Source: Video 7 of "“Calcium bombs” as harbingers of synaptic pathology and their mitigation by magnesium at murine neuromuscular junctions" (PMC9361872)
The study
The authors use isolated mouse nerve-muscle preparations treated with omethoate, an organophosphorus inhibitor of acetylcholinesterase, as a model of excitotoxicity at neuromuscular junctions. They stimulate the nerve, record muscle force and calcium, and test the effect of extracellular magnesium.

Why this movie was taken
It is the last of three recordings described as one flexor digitorum brevis fibre, in 1 mM Mg2+, then 5 mM, then (this movie) immediately after return to 1 mM. The muscle was loaded with the calcium indicator Fluo-4 (brighter when calcium rises) and incubated about 1 h in omethoate (150 µM), with µ-conotoxin GIIIB to block muscle action potentials. The nerve is stimulated in a brief train (20 Hz, 2 s in the matching figure). Single panel in false colour; the colour scale is not given but appears to run from dark blue (dim) to green (brighter). The fibre may move or contract. Frame interval and scale are not stated for this file; the first and last frames show no clock, scale bar or stimulus mark. Mouse genotype is not stated for this recording.

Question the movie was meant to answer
With magnesium back at 1 mM, where does the calcium signal change around nerve stimulation, and what is its time course?

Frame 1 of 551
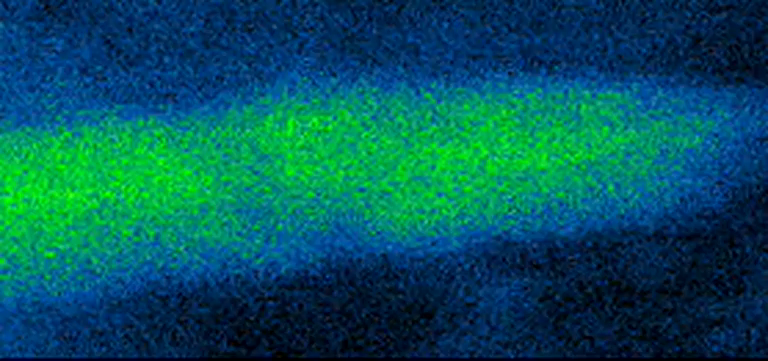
The muscle fibre is probably at rest before the nerve train, though the frame carries no stimulus mark. Fluo-4 shows a moderate, broadly distributed signal along the fibre, without one sharply bounded hot spot that would identify the endplate. Mild unevenness could reflect dye loading or fibre thickness as much as calcium, and the dim tapering end could be the fibre narrowing or leaving focus.

Normally, a motor nerve impulse opens presynaptic calcium channels and the terminal releases acetylcholine. This opens nicotinic receptors at the endplate, and acetylcholinesterase clears the transmitter within milliseconds. The depolarisation then triggers a muscle action potential that releases calcium from the sarcoplasmic reticulum all along the fibre. Here µ-conotoxin blocks the muscle sodium channels, so that propagated release should be largely absent, while omethoate lets acetylcholine linger and reopen receptors. Any evoked rise should therefore stay mainly near the endplate, from calcium entering through the receptors and perhaps from local store release.

Raised magnesium is known to reduce transmitter release by opposing presynaptic calcium entry, and it may also affect the receptors. Back in 1 mM magnesium, the train tests whether the junction can again drive a local calcium rise, and how long that rise outlasts stimulation.

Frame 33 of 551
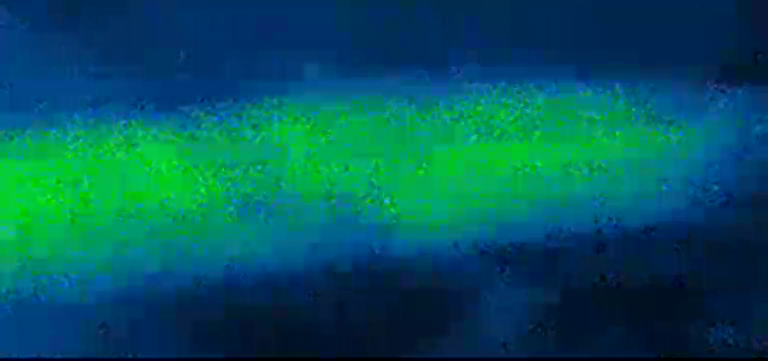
The fibre still appears to be at rest, with no sign yet that the nerve has driven calcium in at the endplate. Fluo-4 keeps the same broad pattern along the fibre, including the dimmer patch partway along, and no focus rises and spreads as a local junctional response should. A faint overall gain in brightness by the last frame is too small and too diffuse to call a response, because video compression has smoothed away the grain seen at the start.

The fibre's edges and tapering end also hold their position, so nothing suggests contraction. Omethoate by itself is therefore not producing visible calcium bursts over this interval. That fits the idea that lingering acetylcholine matters mainly once nerve impulses release a lot of it, although small spontaneous signals could be lost here. These frames probably serve as the pre-train baseline. The persistent unevenness is more likely dye loading, thickness or focus than active calcium entry.

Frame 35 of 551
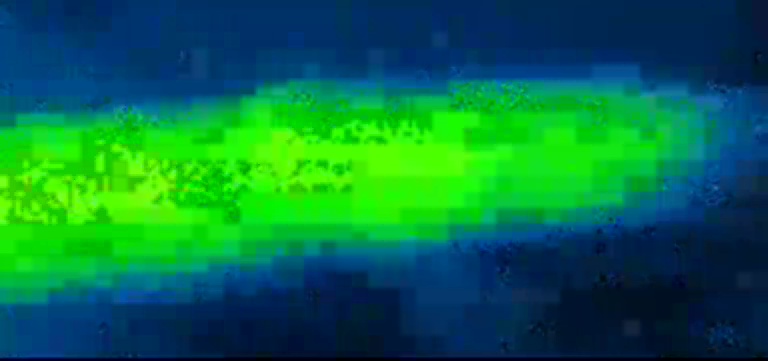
The fibre's cytosolic calcium is now rising abruptly, most likely because the nerve train has begun, although no stimulus mark confirms it. Over two frames Fluo-4 brightens along the whole visible fibre, including the formerly dim patch and the tapering end. It is strongest along the core, midway along and toward the wider end. The surroundings barely change, so a lamp or gain shift is unlikely, and the tip holds its place, giving no clear sign of contraction.

I had expected a rise confined mainly near the endplate, but this one is already broad, with no resolvable origin or travelling front. Calcium entering through nicotinic receptors would diffuse too slowly to fill a fibre unless these frames are widely spaced. More likely, endplate depolarisation spreads passively along this short fibre and triggers sarcoplasmic reticulum release through its voltage sensors. Incomplete µ-conotoxin block, allowing action potentials, would look similar. The junction therefore probably transmits again in 1 mM magnesium.

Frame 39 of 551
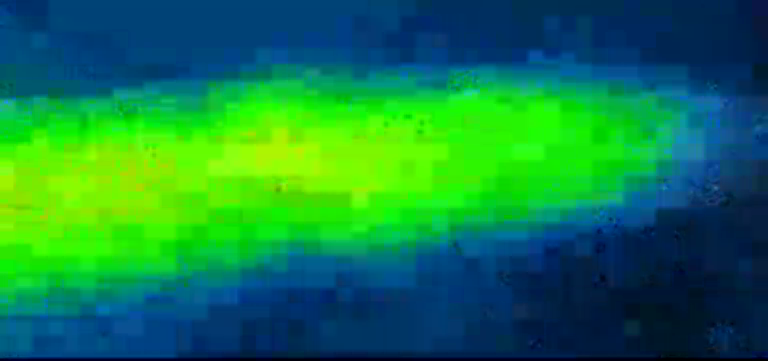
The fibre's calcium is still climbing, now in steps, as expected if each nerve impulse in a continuing train adds release before the previous calcium is cleared. After the first jump Fluo-4 soon flattens, then rises abruptly again in the last frame, most along the wider part and midway along. The two rises begin about five frames apart. If they answer successive impulses at 20 Hz, a frame lasts about 10 ms, but two steps are too few to settle it.

The tapering end gains less and has begun to draw back slightly while the wider part broadens, so the myofilaments are probably starting to shorten within a few frames of the calcium rise.

The gradient along the fibre does not place the endplate. Flexor digitorum brevis fibres are under 1 mm long and effectively isopotential for synaptic responses (PMC9826304), so depolarisation need not fade much with distance, and a thicker part would look brighter for the same calcium. With omethoate blocking acetylcholinesterase, acetylcholine probably accumulates and prolongs receptor opening, sustaining both entry and store release.

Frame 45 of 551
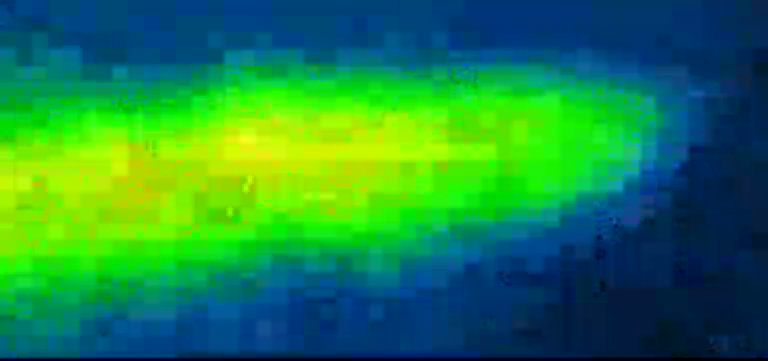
The fibre's shortening is now plain, which suggests that cytosolic calcium has risen enough to bind troponin and let myosin pull on actin. Its tapering end draws back over these six frames, losing its faint point and becoming blunter, while the middle and wider part broaden. A focus change could mimic some of this, but the end's brighter edge also retreats.

Fluo-4 still climbs, with another small step about five frames after the last, as a regular train would produce. The gain is largest along the core midway, where a brighter band emerges. That makes the middle a better candidate for the endplate region, though bunching and thickening of the fibre would also concentrate dye there. Contraction despite µ-conotoxin has been reported in this muscle when acetylcholinesterase is inhibited (PMC9826304). Here it fits store release triggered by passively spreading endplate depolarisation, or an incomplete block. The signal shows no decline yet, so calcium delivery probably still exceeds SERCA reuptake. Dimming at the retreating end should be read as movement, not calcium clearance.

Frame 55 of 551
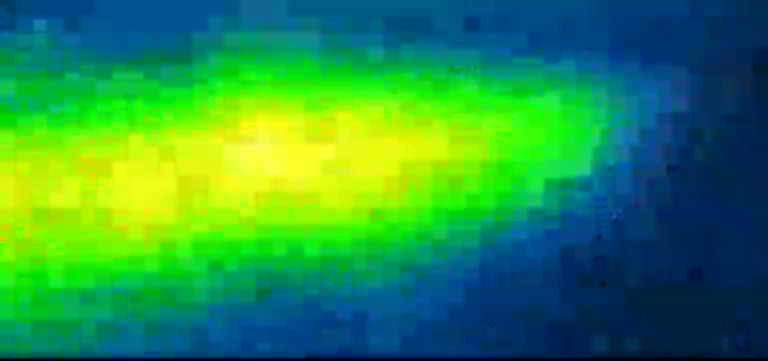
The fibre keeps shortening while its cytosolic calcium continues to build, so release and entry still outpace SERCA and active cross-bridges keep pulling. The tapering end draws back steadily throughout the interval. Fluo-4 rises in small steps still about five frames apart in the wider part, and climbs most midway along, mainly in the second half, where last note's narrow band has become a broader, rounded maximum.

This growing focus strengthens the case for the endplate lying midway. There, acetylcholine spared by omethoate could hold receptors open, adding local calcium entry to the wider store release. Thickening could still account for part of it, since the middle bulges as the end retracts and more dye comes to lie in the light path. A second bright patch toward the wider end appears abruptly with blocky edges, so compression makes it poor evidence for another release site. The shortening shows no relaxation between calcium steps, which suggests a fused contraction rather than separate twitches.

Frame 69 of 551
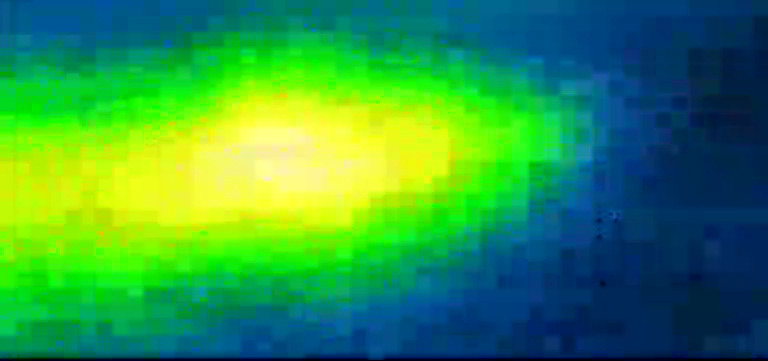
The fibre's calcium rise is becoming focal: midway along, cytosolic calcium still seems to be climbing, while the wider end has nearly levelled off. Fluo-4 brightens there into a pale core, whereas the separate patch toward the wider end blends into a smooth shoulder, supporting the view that it was not a second release site. Store release and SERCA reuptake may be near balance away from the core, while acetylcholine spared by omethoate keeps receptors open and adds calcium at a probable midway endplate.

The train is probably still running: as the fibre nears its plateau, the small rises at five-frame spacing turn into a ripple, with crests about four to five frames apart. Calcium is then being topped up by each impulse and partly cleared between impulses.

The tapering end draws back further and rounds off, and the middle bulges around the focus. That fits a fused contraction with a local contracture, sarcomeres near the junction shortening most and pulling the end inward. Thickening therefore still inflates the focal signal, so its size cannot be read as calcium alone. Neither calcium recovery nor relaxation is visible.

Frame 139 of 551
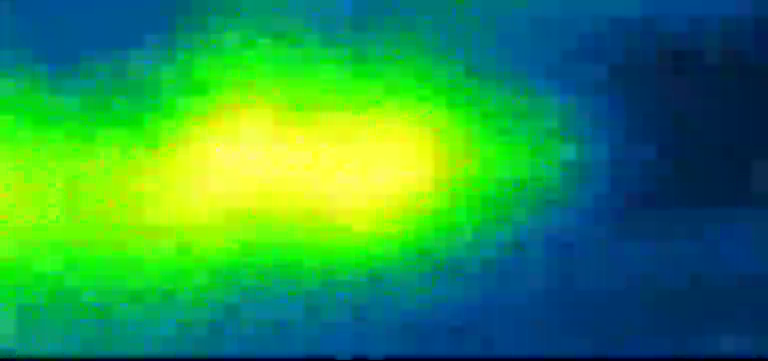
The fibre's calcium passes its peak while the nerve is still driving it. Fluo-4 in the fibre, though not in the dark space beyond its tip, carries a regular ripple with crests about every 4.7 frames throughout this interval, as expected if each impulse of a 20 Hz train still releases calcium; a frame then lasts about 10–11 ms. The midway focus brightens to a maximum around frames 81–92, roughly half a second after onset, then dims, and the wider end declines a little earlier.

The decline is therefore fading of a driven response, not recovery after the train. Terminals may be releasing less acetylcholine per impulse, receptors desensitising, or the sarcoplasmic reticulum releasing less, while SERCA catches up between impulses. Nothing here separates these.

The tapering end retreats until about frame 92, holds, then moves slightly outward after about frame 115, so tension begins to yield soon after calcium does. The central bulge remains while the fibre beside it narrows, as if less active sarcomeres were being stretched by a persistent local contracture. The focus ends as two faint lobes, which probably reflect uneven clearance or deformation, though two calcium sources are possible.

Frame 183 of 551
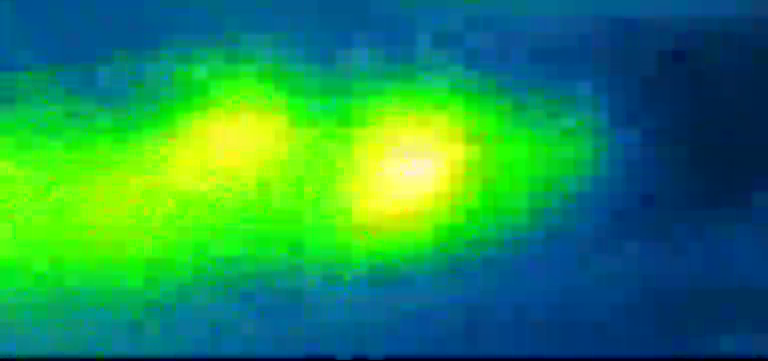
The fibre's calcium is separating into two local foci while the nerve train continues, its ripple still beating through the wider part and the tapering end. The region between the lobes dims steadily, as does the surrounding margin, which fits weakening release with SERCA reuptake keeping up. The lobe nearer the tapering end instead regains brightness from about frame 154, forming a compact, pale core by frames 168–176. The other lobe shrinks and dims to about frames 154–164, then holds or recovers slightly.

The rebound occurs under continuing impulses, so each may be adding acetylcholine to what omethoate has spared, and local supply exceeds local removal. Delayed store release, perhaps through IP3 receptors, is another possibility. The ripple is weaker at the foci than in the wider part, as if the foci held a sustained load rather than following each impulse, though near-saturated Fluo-4 would look the same. Either focus could be the endplate, or both could be parts of one junction or overlapping fibres.

The tapering end moves outward, recovering about a third of its retraction, and the lobes draw apart. General thickening therefore cannot easily explain the rebound, though a contraction knot or return to focus could sharpen it.

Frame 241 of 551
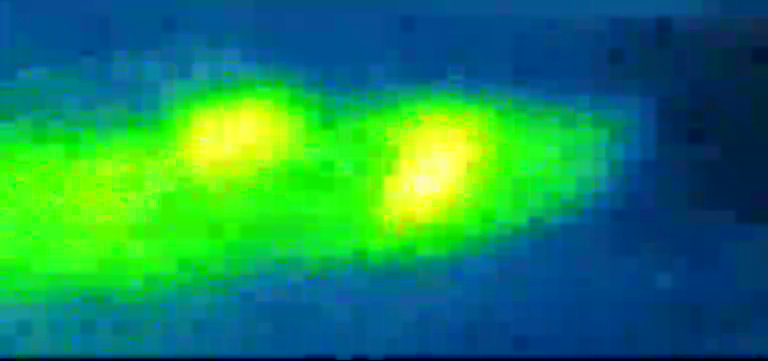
The nerve train ends near frame 233, while two calcium foci are still bright. The ripple that has run since onset stops there, after a little over 40 beats in about 200 frames, close to the 40 impulses of a 2 s, 20 Hz train. Over the next eight frames Fluo-4 falls in the wider part and the tapering end, as expected when impulse-driven store release stops and SERCA lowers bulk calcium.

Until then, the tapering end lengthens steadily, regaining about half of its retraction by frame 233, so relaxation took place during stimulation. Fading release or fewer attached cross-bridges could explain that. The fibre's margins also draw in.

The tip-side focus travels with the lengthening end, so it belongs to this fibre. It stays bright to the end of the train, then its palest core shrinks, leaving an oblique band that may follow the junction or a knot of still-shortened sarcomeres. The other focus, at the fibre's edge, becomes compact and brightens gradually up to the train's end. Both sites now look long-lasting. Lingering acetylcholine, receptor entry or slow store release could sustain either, and they could be parts of one junction, or the edge focus an overlapping fibre's endplate.

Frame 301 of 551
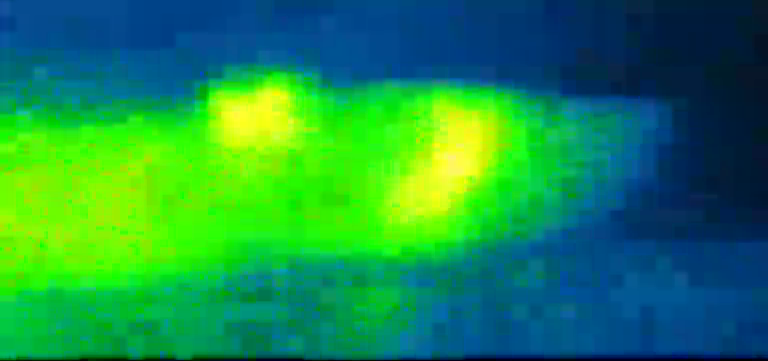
With the train over, the fibre does not simply clear: its calcium signal outlasts the impulses and part of it grows again. No ripple remains. Fluo-4 in the wider part, which dipped as the train stopped, rises slightly through the rest of the interval, and the edge focus brightens to about frames 261–270 before it shrinks and dims. Acetylcholine left by blocked acetylcholinesterase may keep receptors open, or stores may go on releasing. Thickness or focus could mimic the small rise in the wider part, since the fibre is also moving.

The tapering end behaves differently. Fluo-4 falls there until about frame 261 and then stays low, as expected if SERCA removes calcium where impulse-driven release has ceased, while the end edges outward only a little.

The tip-side focus narrows into an oblique band and slowly loses its palest core. Both foci shift toward the tip together, favouring one fibre or mechanically coupled neighbours. Tissue alongside brightens in the same period, more likely a neighbouring fibre moving into view or focus than a new evoked response, though its own lingering calcium cannot be excluded.

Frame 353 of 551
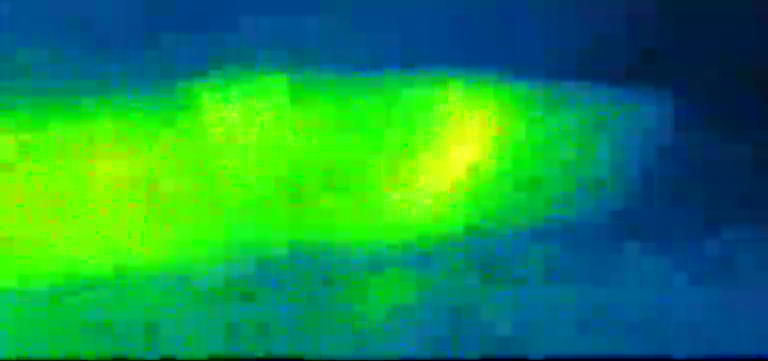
The fibre's two calcium foci are now clearing at different rates. The edge focus loses its bright core steadily, mostly by about frame 336, and ends barely above the adjacent cytosol, while the tip-side oblique band only narrows and dims slowly. Reuptake and extrusion have therefore probably overtaken any remaining supply at the edge site, whereas receptor opening by uncleared acetylcholine, or slow store release, may still feed the band.

The tapering end hardly moves, so lengthening has almost stopped and stretch cannot easily explain the loss. The margin around the fading focus does become smoother, as if a small contraction knot were relaxing, so local thinning or a depth change could contribute. This weakens my suggestion that both foci were equally long-lasting, but a single junction could still clear unevenly.

Fluo-4 in the wider part does not fall and may brighten slightly. With the end also steady, the bulk signal has plateaued, which may mean incomplete calcium recovery or simply greater thickness there.

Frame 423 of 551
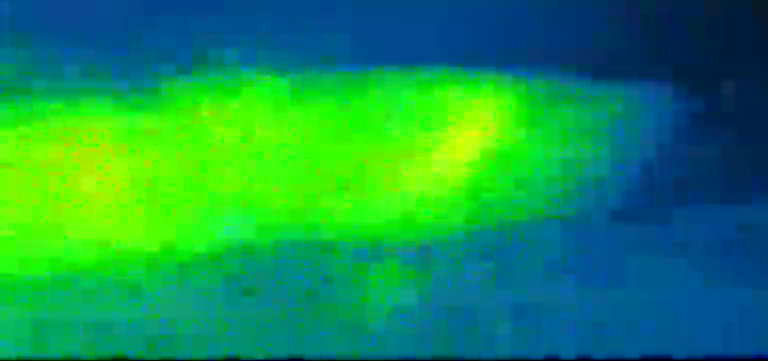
The fibre is clearing its last sharp calcium signals, while its length and bulk calcium hardly change. The edge focus has merged into the neighbouring cytosol by about frame 388. The tip-side band loses brightness gradually, most clearly from its lower half, but still stands out. Supply at this site is therefore likely waning, as acetylcholine diffuses away or receptors desensitise, with SERCA reuptake and extrusion removing what still enters.

The tapering end's faint point sharpens, but its position shows no clear change, leaving about half of the original retraction in place. Lengthening has therefore stalled, and stretch cannot explain much of the band's fading. A band that fades from one side would also seem to shift a little tipward without moving.

Fluo-4 in the wider part stays high, in a tighter patch, well over a second after the last impulse. That persistence fits incomplete bulk recovery, with entry or leak nearly matching removal, and low-level calcium could be what keeps cross-bridges attached. Thickness or focus could still contribute, and no new evoked rise appears.

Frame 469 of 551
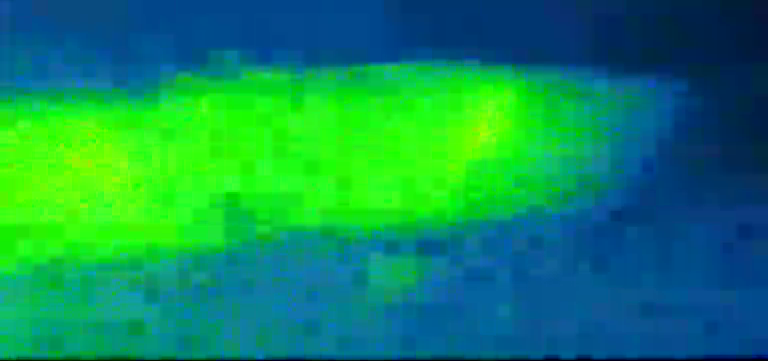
The fibre's bulk calcium is now falling again, so SERCA reuptake and slower extrusion have begun to exceed any remaining leak or entry. Fluo-4 in the wider part, which I had called a plateau, fades gradually after about frame 438, some 2 s after the last beat, with little change in that part's width. At least some of the signal held there was therefore probably incomplete calcium recovery, not thickness alone. The adjacent tissue and the small spot in it dim too, so less out-of-focus light from the fibre, or slow clearance in a neighbour, could contribute.

The tip-side band keeps shrinking from its lower half and survives as a small patch near the fibre's upper margin. If this is an endplate, its remaining calcium supply is now confined to a small part of it, with acetylcholine diffusing away or receptors desensitising elsewhere. The tapering end holds its position, so the fall in calcium has not yet brought visible re-lengthening; slack or slowly detaching cross-bridges could explain that lag. The sudden dark notch in the lower margin is blocky and probably compression, and no new evoked rise appears.

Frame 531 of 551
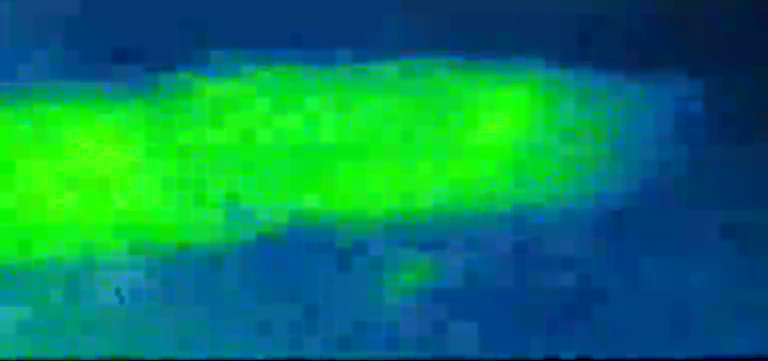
The fibre is in a slow recovery phase, with calcium removal still slightly ahead of any remaining entry or leak. Fluo-4 fades gradually from the wider end through the middle, with no abrupt step. The tip-side patch loses its palest core by about frame 510 and ends as a diffuse shoulder a little brighter than the nearby cytosol, so supply there has probably become small, although a weak local excess remains.

The tapering end shifts outward only slightly and the lower margin draws in a little, so any late relaxation is small and thinning can add little to the fading. The tissue alongside dims more clearly, while its small spot persists and stands out better. That weakens my earlier suggestion that the spot was fading with its surroundings; it may be a separate structure, revealed as a neighbouring fibre or out-of-focus light recedes.

The signal has now outlasted the last beat of the train by about 300 frames, roughly 3 s if the beats were at 20 Hz. Calcium took about 50 frames to peak during the train, so clearance is far slower than the evoked rise, as expected if transmitter, receptors or stores keep supplying calcium after the nerve falls silent.

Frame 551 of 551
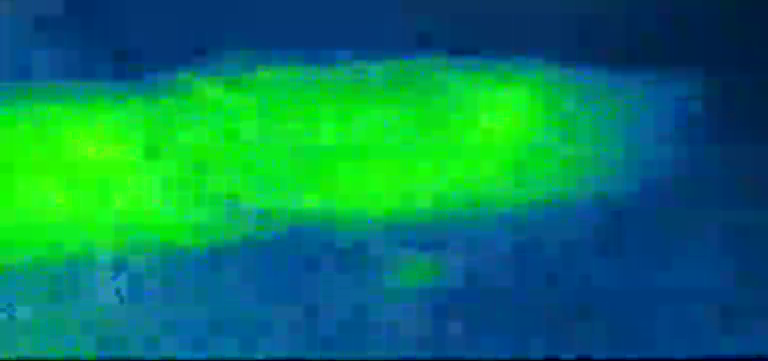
The fibre ends the recording still recovering very slowly, with calcium removal only slightly ahead of any remaining leak or entry. Fluo-4 fades a little more through the middle, mainly along its upper margin, and in the wider end. The tapering end nearly holds its position, so stretch explains little of this fading, though slight narrowing at the margin could contribute.

The tip-side patch does not fade with its surroundings and stands out a little more clearly. Weak receptor-driven entry or slow store release may persist at this site. A fixed structure such as dye-filled nuclei beneath a junction is less likely, because no such patch stood out at rest.

With magnesium back at 1 mM, the train was followed step by step at onset, gave a broad rise that peaked and faded under stimulation, and left foci and bulk signal for more than 3 s after its last beat, taking the beats as 20 Hz. The wider part still keeps about half of its peak brightening and the tip has recovered little more than half of its retraction, so neither calcium nor length is back to rest.

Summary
Nerve impulses release acetylcholine, which opens endplate receptors; with acetylcholinesterase inhibited, that opening should be prolonged. µ-Conotoxin should limit muscle action potentials and so favour a local response. Fluo-4 reports the resulting calcium. The fibre was quiet through frame 33, then its calcium rose along the whole visible length in two frames and climbed in steps about 4.7 frames apart. The same beat rippled through the fibre's signal until about frame 233 and then stopped, so it most likely marks the nerve train: a little over 40 beats in 200 frames, close to 2 s at 20 Hz. The tapering end began to draw back by about frame 39 and was shortest at frames 85–115, while the middle thickened. Calcium became focal midway along and peaked around frames 81–92. It then faded during continuing stimulation, two foci separated, the tip-side one rebrightened from about frame 154, and about half of the shortening was regained. When the train stopped, bulk calcium dipped briefly, then held or rose slightly until about frame 430 before falling slowly. The edge focus brightened to about frames 261–270 and merged with its surroundings by about frame 388; the tip-side focus narrowed to a band and then a small patch. At frame 551 the wider part kept about half of its peak brightening on the display scale, and the tip had re-extended by little more than half. SERCA reuptake probably drove the clearance, while lingering receptor activation or store release sustained the signal after the train.

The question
The movie answers most of it. The signal rises first along the whole visible fibre (frames 33–35), concentrates midway (55–92), fades and splits into two foci during the train, and outlasts the train by more than 300 frames. If the beats are the 20 Hz impulses, a frame lasts about 10–11 ms: the peak comes roughly 0.5–0.6 s after onset, the train lasts about 2 s, and signal remains over 3 s later. The junction therefore transmits throughout the train at 1 mM magnesium. The companion recordings carry the same beat for about 200 frames. At 5 mM the signal stayed high through the train but fell close to its starting level within about 100 frames of its end, with no lasting focus; here it stayed well above rest. That fits a reversible effect of magnesium mainly on the post-train signal, from one fibre. Which focus is the endplate remains open: in the first 1 mM recording the edge site was brightest and lasted longest, here the tip-side one did. Movement and thickening distort the intensities.

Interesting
First, the onset is broad and the fibre shortens despite µ-conotoxin. Fibres of this muscle are under 1 mm long and effectively isopotential for synaptic responses, and contraction under µ-conotoxin is known when acetylcholinesterase is inhibited (PMC9826304). Endplate depolarisation spreading passively could therefore trigger store release everywhere, or sodium channel block may be incomplete; the broad rise is certain, its cause is not. Record membrane potential, add tetrodotoxin after confirming conduction block by direct muscle stimulation, and image with contraction blocked.

Second, calcium and length partly recover while impulses continue, yet the bulk signal stops falling soon after they end. Falling transmitter release, receptor desensitisation or reduced store release could explain the fade; uncleared acetylcholine or continuing store release could explain the aftersignal. I am confident of the order, less of the causes. Record endplate potentials with the calcium signal, and add a nicotinic blocker just after the train.

Third, the two foci follow different courses: the tip-side one rebrightens during the train, and the edge one brightens after it but clears sooner. They ripple less than the wider part, as if holding a sustained load or saturating the dye. They may be parts of one junction, a contraction knot beside it, or an overlapping fibre. Label receptors with α-bungarotoxin, inhibit IP3 receptors, and use a lower-affinity or ratiometric indicator in confocal stacks.

